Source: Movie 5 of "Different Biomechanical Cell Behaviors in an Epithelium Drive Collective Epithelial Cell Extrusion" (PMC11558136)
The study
The authors mix epithelial cell lines that differ in mechanical properties and in the level of the polarity protein aPKCi, and follow how the cells move, orient and exert forces on their substrate.

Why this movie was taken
It follows local cell orientation in a co-culture of MCF-10A human mammary epithelial cells (wild type) with 10% MDCKII canine kidney epithelial cells overexpressing GFP-aPKCi (doxycycline-inducible). No drug treatment is listed. Single panel: live phase contrast in grey, with short red lines drawn on a grid. Each line gives the local orientation computed from the phase image (averaged over about 3-4 cells in the paper's method); it has no arrowhead and is not a velocity. GFP is not shown, so colour does not distinguish the two cell types. One frame every 10 min, 67 frames; no clock is printed and the start time after seeding is not stated. Scale bar 100 µm.

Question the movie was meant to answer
How are cells oriented in different parts of the mixed monolayer, and does this change over time?

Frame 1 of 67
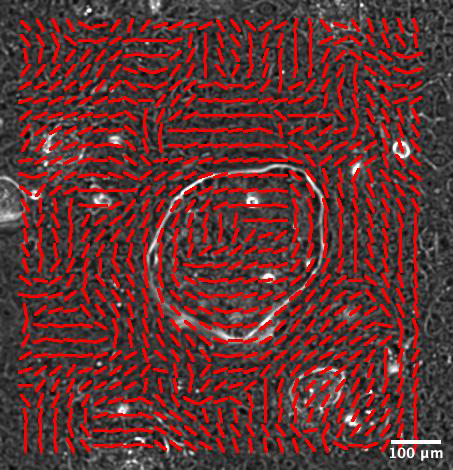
Two epithelia share this confluent sheet: human MCF-10A cells, the majority, and about 10% canine MDCKII cells overexpressing the polarity kinase aPKCi. Epithelial cells bind neighbours through cadherin junctions, pull on them with cortical actomyosin and crawl on the substrate, so each cell's long axis reflects local tension, crowding and flow. aPKCi helps set apical-basal polarity and can alter junctional contractility. The experiment asks whether contact between unlike populations organises cell orientation.

The populations appear to have already segregated. A compact island about 350 µm across sits within the sheet, with a smaller one nearby and another cut off at the edge of the field. These are probably MDCKII clusters, given their minority share, though GFP is not shown. The large island's smooth, rounded outline suggests a boundary under tension, and its bright phase rim suggests a step in height.

Orientation runs mostly parallel to that boundary on both sides, although the rim itself can bias a measurement made from phase contrast. Inside, the axes follow the margin near the edge but turn sharply between directions toward the centre. Farther out, the surrounding cells form patches of shared alignment that meet at abrupt angles, with no single sheet-wide axis. One frame cannot show whether this order is stable.

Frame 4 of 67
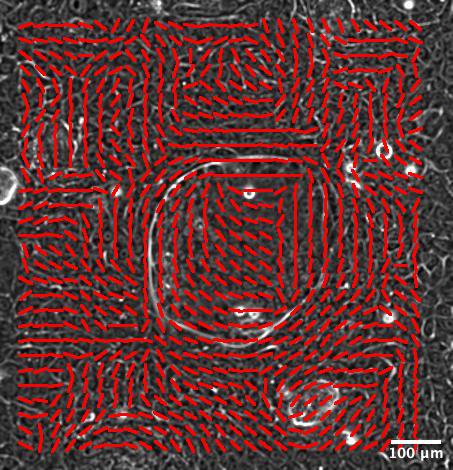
The island boundary holds while cells on both sides rearrange. Over three frames the large island loses its tilted, cornered outline and becomes a rounder-sided block, its upper-left and lower-left flanks bulging outward and its top edge advancing slightly; its area grows by roughly 15%. Smoothing of corners fits tension along the interface, though pressure from within or cells spreading at the margin must supply the growth. The stated interval is 10 min, but cells here change between frames about as much as over three to six ten-minute frames in the study's companion movies, so one frame is probably 30-60 min and I count frames.

Cells lining the boundary keep their axes parallel to it throughout, so this order is more persistent than the patches farther out. In the surrounding sheet, for example, a patch near the small cut-off island turns from lying across the field to standing nearly at right angles. Cells probably exchange neighbours and change shape there, but nearly round cells have weakly defined axes, and sharper focus in this frame may contribute.

The island's core also reorients, from mostly crosswise rows through mixed directions to a shared diagonal, while its flanks follow the edge. Alignment therefore seems anchored at the interface, rim bias aside.

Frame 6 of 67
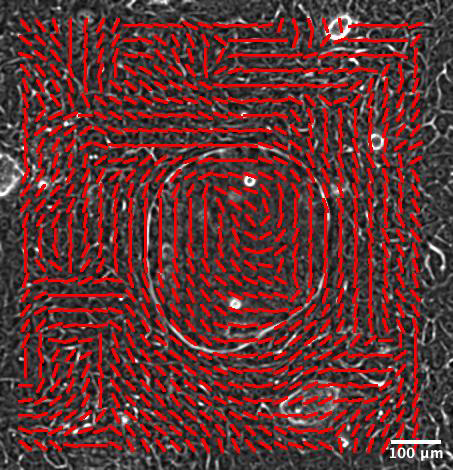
The surrounding MCF-10A-like sheet is coming into register with the island, so boundary-parallel order now reaches farther out. Cells beside the left flank that lay pointing at the island have mostly turned alongside it. Those off its lower-left shoulder now follow its slope, and the aligned zone along the right flank lengthens. Probably the island's edge gives neighbours a direction, passed outward through junctions as they are pushed or flow past, though these patches may turn again.

The island extends by roughly 15–20 µm at its top edge and less at its base, becoming taller with a rounder upper-right corner. This fits spreading or internal pressure together with line tension. Its top-edge advance is not matched by the smaller island below, arguing against whole-field drift.

The core's shared diagonal did not last: over two frames it gave way to curved, roughly nested axes. The core may therefore have only weakly defined orientation, while the cells nearest the margin stay parallel to it.

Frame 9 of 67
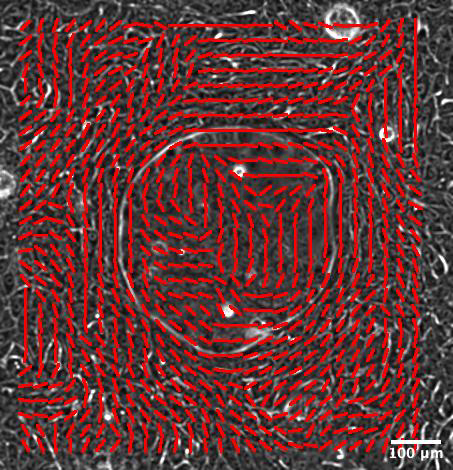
The island is now spreading into the surrounding sheet, mostly at its left flank (about 55 µm) and top (about 35 µm), far less at its right and base. The left flank moves outward at every step, fastest after the first frame. Two bright bodies riding on the island separate, so the tissue itself is probably expanding. It covers roughly 30% more area in three frames. At the stated interval the flank would move about 110 µm per hour, roughly ten times the edge speed measured for spreading MDCK sheets in other work (about 11 µm per hour, PMC4831833); with frames nearer an hour apart it is about 18 µm per hour, a plausible crawling speed. Even then division alone would need a doubling within about half a day, so cells flattening and crawling outward probably contribute most.

The surrounding cells yield: next to the left flank, thin strands run along the edge and the parallel band moves outward with it, as though these cells are squeezed and sheared by the advance. Aligned arcs now also wrap beneath the island, and the smaller island's outline is no longer distinct there.

Register farther out is only partly retained: lower-left cells now stand upright, but some beside the mid-left flank have turned across it again. The core reorganises into differently directed blocks, strengthening the idea that order is held at the moving interface.

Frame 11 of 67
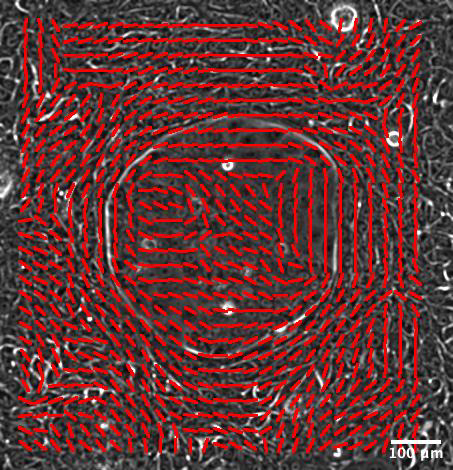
The island keeps spreading into the surrounding sheet, and that sheet is becoming more completely ordered around it. Its left flank and top each gain roughly 25 µm at a fairly even pace, while its right side and base gain under 10 µm, so the spread remains lopsided. A ring-shaped body just behind the left flank travels left almost as far as the edge does, suggesting that tissue moves with the margin rather than the margin alone extending.

Surrounding cells align with the edge over a greater distance. Above the island the parallel band widens toward the left, and cells off its lower-left, upright before, now tilt along its shoulder. The advancing edge is probably compressing and shearing them.

In the core, upright axes give way to crosswise and diagonal ones. The left interior lies across its nearby edge, perhaps stretched toward it, though the core has reoriented repeatedly. The two bright riding bodies barely separate further, so the earlier evidence for expansion throughout the island does not extend here.

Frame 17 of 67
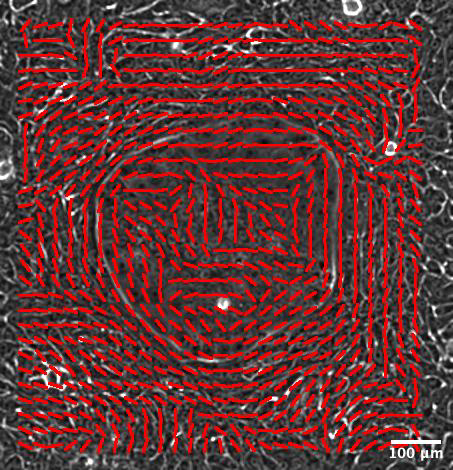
The island's spread is stalling, while the order around it persists. The left flank gains only about 15-20 µm over six frames, mostly early, after gaining about 25 µm in the preceding two; the other sides barely move. Its area tops out at about twice that of the first frame. Resistance from the crowded surrounding cells may be balancing the outward push, or the island's cells may have finished spreading. The rim also dims, consistent with a lower step in height, though focus could contribute.

Cells beyond the upper-left shoulder now form stacked curved strands along the edge, the band above the island lengthens, and mid-left cells turn parallel to the flank. This order therefore does not need rapid advance; retained strain or boundary tension could sustain it. Farther out it remains fragile: some lower-left cells turn crosswise, and a patch near the upper-right shoulder breaks up late.

The left interior's crosswise axes gave way to diagonal and upright ones, weakening my suggestion of sustained stretch toward the edge. The core still reshuffles.

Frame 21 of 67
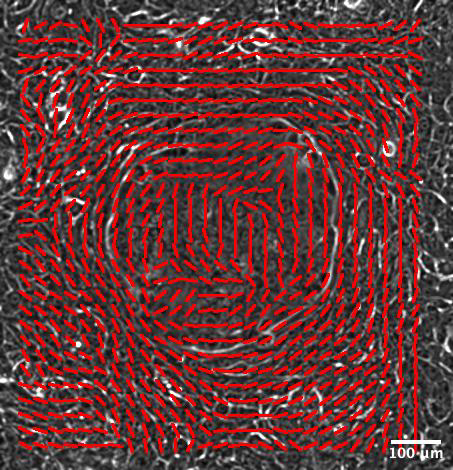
The island has gone from stalling to partial retreat, while the order around it becomes more complete. Its left flank withdraws about 20 µm in small, steady steps and its base pulls in by nearly as much, while the right side barely moves and the upper-right shoulder does not retreat. The rim brightens in places, as expected if the tissue contracts and thickens again, though focus may contribute. Inward pushing by the crowded surrounding cells is equally possible.

Those cells now form a nearly continuous ring: the crosswise lower-left patch turns along the island's slope, the broken upper-right patch comes back into line, and the right-hand upright band extends downward. Because this happens without outward advance, active pushing by the island is not needed. Inward crowding that flattens neighbours against the boundary would fit; cells simply stretched inward should instead point toward it.

The core's mixed blocks first merge into broad upright order, then crosswise axes reappear near its base, so reorganisation continues.

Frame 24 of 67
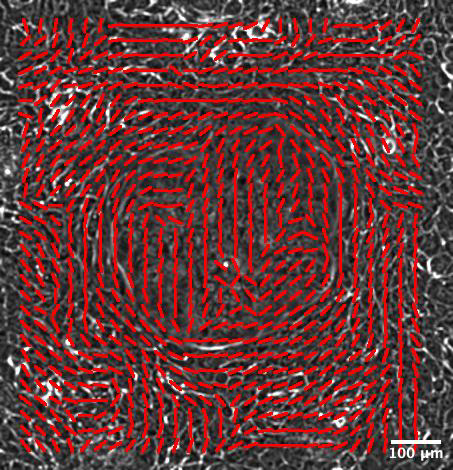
The island has largely stopped retreating: over three frames its right side holds, and the left flank, base and upper-left shoulder draw in by no more than about 10 µm. Outward and inward forces at the boundary may be close to balance. Most of the rim fades while the base stays bright, so a renewed thickening is not supported, though focus could contribute.

Inside, the crosswise cells above the base give way to upright order, starting at the left within a frame and reaching most of the base by the third. These axes now meet the base nearly end-on, leaving only a thin parallel layer, and upright axes likewise reach close to the top. Interior order near the margin is therefore shallower than my earlier notes implied. Stretch between top and base could align these cells, but weak, easily reset axes remain plausible.

Outside, the parallel band hugs the island, but the outer ring frays: an upright patch below the base widens and points toward the island. Influence from the boundary probably fades with distance.

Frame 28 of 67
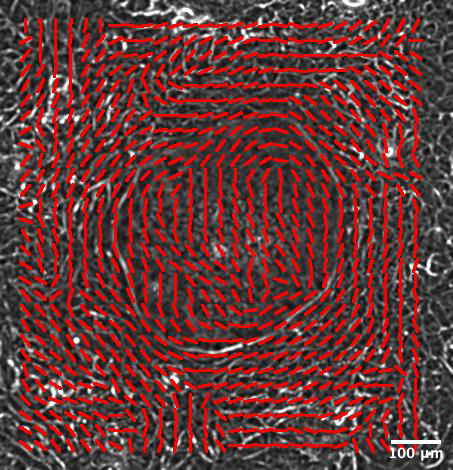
The island nearly holds its size, with its upper-left flank appearing to draw in slightly, as interior order becomes more boundary-parallel. Several nested layers of axes now arch beneath the top edge, and upright axes line both flanks. The upright order above the base did not last, so the shallow interior alignment I described was transient: crosswise axes returned within one frame, and the base layer is now curved. The core passes through small closed loops and crosswise blocks to a steep diagonal. A margin of parallel axes cannot continue inward as one uniform direction, so mismatches must sit somewhere inside; cells probably keep shifting them, which could explain the reshuffling.

The rim brightens around the base and lower flanks, which fits slight contraction or thickening, or a focus change.

Outside, the upright patch below the base shrinks away from the island, while lower-left axes follow its slope. Beyond the upper-left shoulder, however, the crosswise band breaks into steeper axes, leaving distant order local and reversible.

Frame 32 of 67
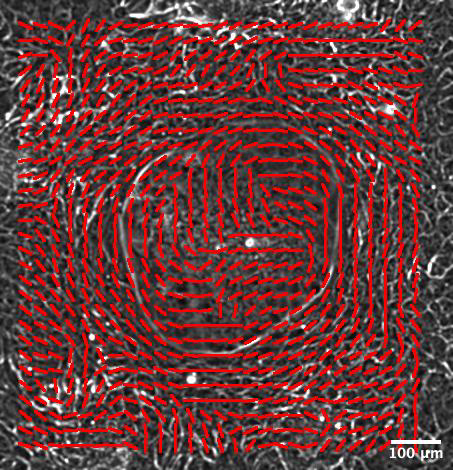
The island keeps its size while its interior order is redistributed and the surrounding ring is reshaped. The base, flanks and top stay within roughly 10 µm, so this realignment needs little net boundary movement.

Inside, crosswise axes appear above the middle of the base within one frame, and in the last frame the lower-left block switches from upright to crosswise. The base now carries several parallel layers, but the right flank's upright zone thins as crosswise axes meet it nearly end-on. My nested picture was thus only partly stable. Quarter-turns between successive frames probably reflect nearly round cells whose small shape changes flip a weak average, although an interval of up to an hour would also leave time for cells to change shape or neighbours. A bright, rounded body appears in the core and persists; it could be a dividing or dying cell.

Outside, the upright patch below the base tilts, then largely joins the parallel band, and axes beyond the upper-left shoulder become shallower, following its slope. Maintained boundary tension or crowding could sustain this. The gain is not general: steep axes break the outer band above the island, and farther lower-left a new upright patch keeps distant order unstable.

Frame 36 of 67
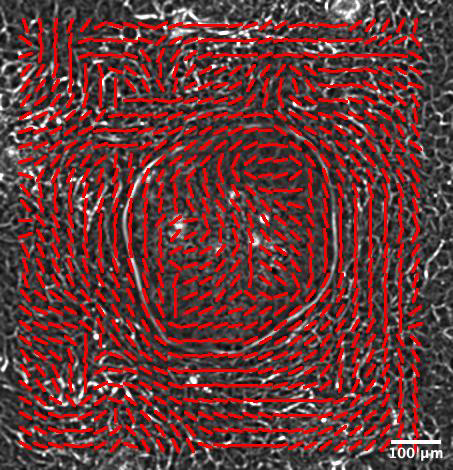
The island pulls in slightly, while its margin regains continuous boundary-parallel order and its core stays unsettled. The left flank draws in by roughly 10 µm, the right by less, and the base and top barely move. The rim brightens along the flanks and base, which fits mild contraction and thickening, though focus could contribute.

Inside, cells above the base turn upright within one frame, and the left half follows. By the third frame crosswise layers return along the base, and both flanks end lined by upright axes. The margin therefore recovers its alignment repeatedly, as a persistent boundary cue would predict. The single bright body in the core is joined by several others. These could be dividing, dying or extruded cells, and their contrast may disturb the measured axes there.

Outside, cells far beyond the left flank swing from pointing at the island to steeper axes, widening the parallel zone. The remaining upright patch well below the base tilts diagonally. Beyond the upper-left shoulder, a crosswise band coexists with a growing upright patch, so distant order remains unstable.

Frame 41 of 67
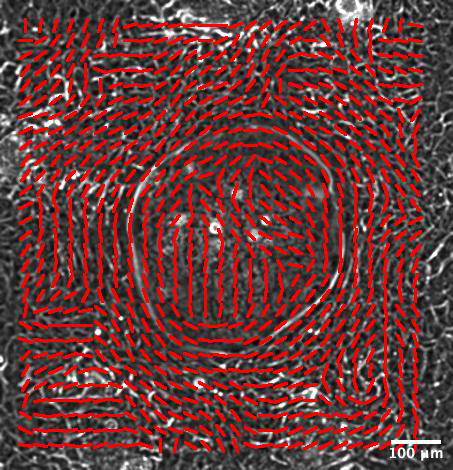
The island holds its size while the surrounding cells extend their alignment along its upper-left shoulder. Both flanks shift about 10 µm the same way, as does a bright body far outside, so this is probably drift rather than migration.

Beyond that shoulder, the upright patch dissolves within two frames and the cells settle into a broad diagonal band following the island's slope. The band then persists, apart from small upright patches at its outer fringe. Maintained tension or crowding could recruit cells this way without the island advancing. Order is lost elsewhere, however: beyond the first layers at the right flank and lower-right shoulder, cells that ran parallel to the edge now slant away from it.

The widening I described beyond the left flank was brief: those cells point at the island again within a frame or two, then turn steep by the fourth. Farther lower-left, a crosswise patch forms, so distant order stays reversible.

Inside, crosswise layers above the base give way to upright axes in the last two frames, thinning the basal parallel layer again. This recurrence favours weak, easily reset axes over lasting stretch. A bright ring-shaped body appears in the core, possibly a rounded dividing or dying cell.

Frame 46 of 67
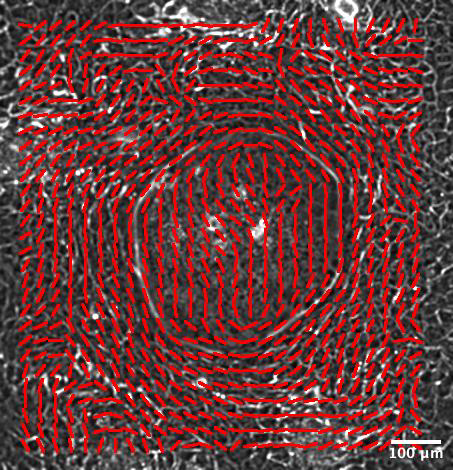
The surrounding cells deepen their ring around the island, although the boundary moves little. The crosswise lower-left patch dissolves within about three frames as its cells turn along the island's slope. Beneath the base and off the lower-right shoulder, steep axes join broad nested arcs, and above the island the parallel band thickens. The left flank and top draw in by roughly 10 µm while the upper-right shoulder bulges slightly, so the island changes shape more than size. This again favours maintained tension or crowding over outward pushing. Beyond the ring, a new upright patch forms in the far lower left and the upper-left band's outer fringe frays.

Inside, upright axes spread across most of the island despite a brief diagonal interlude, leaving only thin parallel layers at top and base. Vertical stretch is possible, but the interruption keeps weak axes plausible. Two bright bodies in the core come together into one irregular mass, perhaps extruded or dying cells clumping; the ring-shaped body loses its sharp outline without a visible division.

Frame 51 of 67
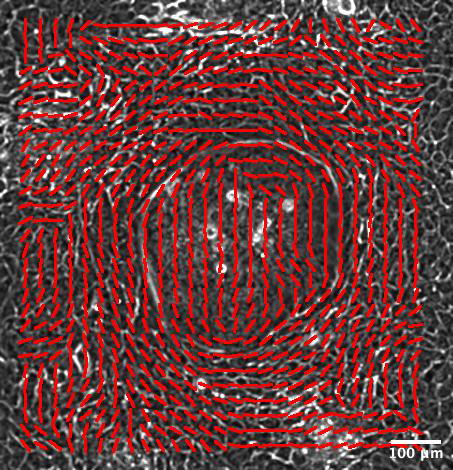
The island resumes a lopsided retreat, and order around it extends outward as it does. Its left flank and top, the sides that spread most earlier, draw in by roughly 15-20 µm in fairly steady steps. The right side and base hold, and a bright body just below the base stays put, so this is not drift. Active contraction or pressure from the crowded surrounding cells could cause it.

Above the island, upright patches interrupt the parallel cells early on, then dissolve within the last two or three frames, leaving a deeper crosswise band. Upright axes beyond the right flank also reach farther out. At the outer lower right, however, an upright patch breaks the nested arcs, and late on a few cells far left point at the island again.

Inside, diagonal core axes become mostly upright, while parallel layers thicken beneath the top. The upright order has now lasted, making some vertical elongation more plausible. More bright bodies appear, perhaps rounded or extruded cells, and the irregular mass loosens, so its clumping was not lasting.

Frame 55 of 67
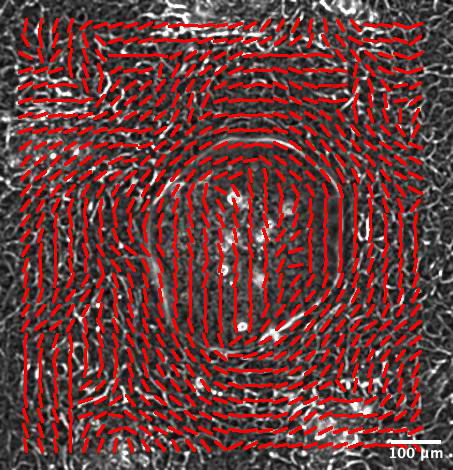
The island keeps drawing in lopsidedly, and its outline begins to deform locally rather than simply shrink. The left flank retreats by roughly 15 µm while the top and right side hold, as does the bright body below the base, again excluding drift. In the last frame a shallow dent appears mid-left, and cells just outside it slant toward the island, breaking the parallel band there. Neighbours may be stretched inward behind the retreating edge, or pushing in; one frame cannot decide. The lower-right rim straightens and brightens, perhaps through local tension or thickening.

Inside, cells along the lower right tilt parallel to that edge, and a small crosswise patch forms near the right flank. Parallel layers thicken beneath the top, but upright axes return there at the end. The upright order thus survives mainly in the left and central island, so island-wide elongation looks less likely. A new rounded body appears near the base, possibly a dividing or dying cell.

Outside, far-left cells turn steep and lower-right arcs partly re-form, while upright cells interrupt the upper-right band.

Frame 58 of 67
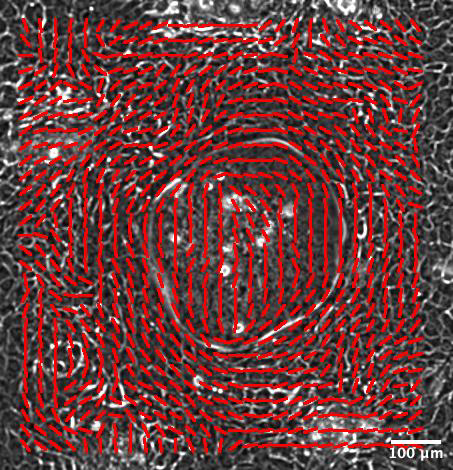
The island stops retreating and its outline heals. The mid-left dent smooths out within about two frames, and the cells outside it turn from slanting at the island back to parallel. Flanks, top and base otherwise stay within roughly 10 µm. Rounding without net advance fits tension along the interface, though a local push from inside could also refill a dent. The dent was therefore a passing disturbance.

Inside, the crosswise patch near the right flank first becomes a diagonal block, then turns upright by the second frame, so the upright order again spans most of the island, contrary to my last note that it was confined to the left and centre. Parallel layers beneath the top are restored, and those along the lower-right edge persist.

Outside, the upper-right upright patch dissolves last, its cells now following the shoulder. But upright axes cut farther into the lower-right arcs, and some far-left cells point at the island again, so distant order stays reversible.

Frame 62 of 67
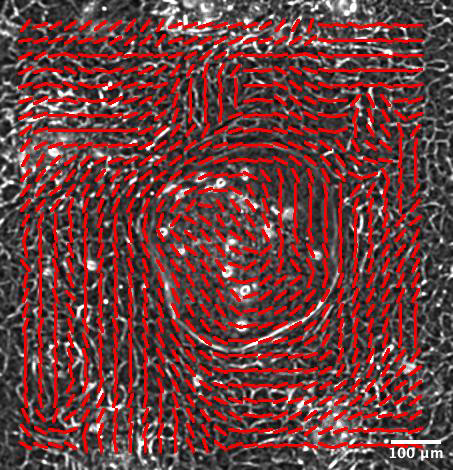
The island's core loses its upright order while the margin stays organised, which weakens the case for lasting vertical elongation. Diagonal axes appear in the upper core within one frame and spread downward. By the third frame the core carries diagonals and short crosswise rows, then nested arcs above the base, with upright axes kept mainly along the right flank. Several bright ring-shaped bodies appear nearby, perhaps rounded dividing, dying or extruded cells. They could disturb local packing or the axis measurement, but the turn spreads beyond them, so a weak, easily reset average remains likely.

The left flank and base hold in position, though the left flank straightens and meets the upper-left shoulder at a corner. The right flank draws in by roughly 10-15 µm and most of the upper rim fades.

Outside, far-left cells that pointed at the island turn upright within two or three frames, joining a deep parallel block. Lower-right arcs partly recover. However, an upright patch grows above the island beyond the layers hugging its edge, and upper-right order breaks up, so distant cells still realign independently of the boundary.

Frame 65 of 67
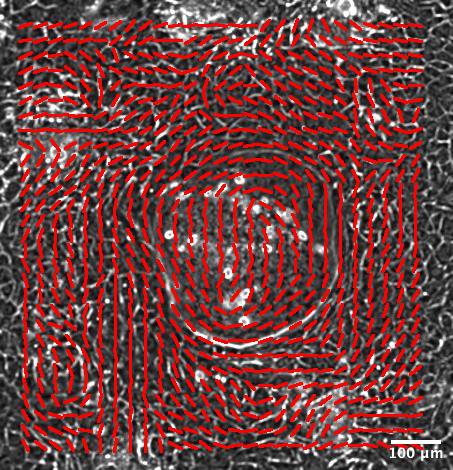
The island's core returns to upright order while its boundary stays put, so the loss I described last was brief. The left and upper core turn upright within one frame. The change then spreads rightward and down, leaving arcs beneath the top and above the base. The flanks, top and base stay within roughly 10 µm, and the ring-shaped bodies persist without a visible division. A switch between successive frames fits nearly round cells with a weak average axis. Since the core has repeatedly come back to upright, though, slight vertical elongation or guidance from the flanks may bias it that way.

Outside, the upright patch above the island lasts about two frames, then largely breaks into shallower diagonal axes. Cells beyond the right flank become steeper, extending the parallel zone, and those off the lower-left of the base tilt along its slope, while the deeper layers below the base lose their register. Farther out, the far-left block becomes interrupted by diagonals and the upper-right upright patch persists, so stable order still belongs mainly to the boundary.

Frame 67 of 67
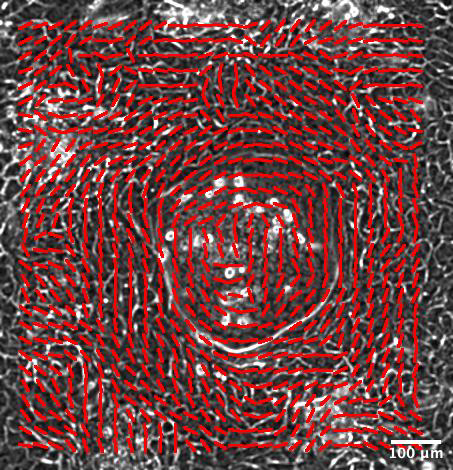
The movie ends with the island's boundary steady and its core changing again, so the return to upright order I described last was only partial. Within one frame crosswise rows appear around a ring-shaped body in the lower core, and they persist, while upright axes remain mainly in the right core and along the flanks. Small bright bodies now sit beside that ring and near the base. Division, fragmentation of dying cells or newly arrived debris could explain them, and they may disturb the local axis measurement.

Outside, cells off the lower-left shoulder tilt from upright to follow its slope, and the upper-right upright patch gives way to diagonals along that shoulder. But the far-left block breaks up, some cells pointing at the island again.

Over the whole movie, parallel order at the interface outlasts advance, retreat and stalling. Sustained boundary tension or crowding probably maintains it, though orientation alone cannot separate these.

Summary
Cadherin junctions, cortical actomyosin and traction couple the cells of this sheet, so their long axes reflect local tension, crowding and flow. A large, smooth-edged island, probably MDCKII cells overexpressing aPKCi, was already segregated from the presumed MCF-10A majority at the start. By frame 16 it had spread from roughly 350 to 480 µm across, mainly leftward and upward, about doubling its area. It stalled there, was retreating by frame 21, and then alternated pauses with slow inward movement. It ended at frame 67 about 380 µm wide and 395 µm tall.

Cells within about 60 µm of the island were mostly parallel to its edge from the first frame and stayed so through advance, stall and retreat. Layers 100-150 µm away came into register over the first 10-12 frames. A dent at frame 55 softened within about two frames. The core and distant patches kept reorienting. Boundary tension or crowding probably sustains the ring, but forces were not measured.

Frames are stated to be 10 min apart, but cells change between them as much as over three to six ten-minute frames in companion movies, so one frame is probably 30-60 min and the movie one to three days long.

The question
The movie answers this partly. Cells on both sides of the interface lie mostly parallel to it, as frames 1, 17, 32, 55 and 67 show. Outside, this order extends over several cell layers and reaches farther after frame 12 than in frame 1, though never fixed. Distant cells form patches that turn within a few frames. Inside, margin layers vary in depth. The core is the least persistent region: mixed blocks (frames 17, 32), then a long, mostly upright period (about frames 43-60), then diagonals, upright axes again, and nested arcs with crosswise rows (67).

The limits are that cell identity is inferred (in the study's paired phase and GFP movies, GFP marks such an island), the bright rim can bias the nearest axes, one large island was followed, and this movie has no control to show what aPKCi contributes.

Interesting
1. The island's spread partly reversed: its area about doubled by frame 17, then fell to roughly 20-30% above its starting value. An island in the study's four-day co-culture movie also spreads, then shrinks. Cells may flatten, then contract, pile up or be compressed by neighbours. I am confident of the size change, not the cause. Traction imaging, height measurements, and inhibiting myosin or ablating the surrounding cells could test this.

2. Bright rounded bodies, few early and almost absent around frame 21, accumulated to about twenty in frame 67 as the island shrank. Crowding might drive extrusion or death, but division or settled debris is possible; the study reports that cells in a ten-day cluster, stained for cleaved caspase-3, are alive. The increase is clear and its meaning is uncertain. Live death and nuclear markers with confocal sections would distinguish these.

3. A margin of parallel axes requires mismatches (topological defects) inside, and these kept moving through the core. In other epithelial monolayers extrusion correlates with such defects (PMC10112887). Here they might concentrate stress or extrusion, or merely reflect weak axes in nearly round cells. I favour the latter, with low confidence. Segmenting cells, then comparing elongation, defect positions and extrusion sites, would test it.

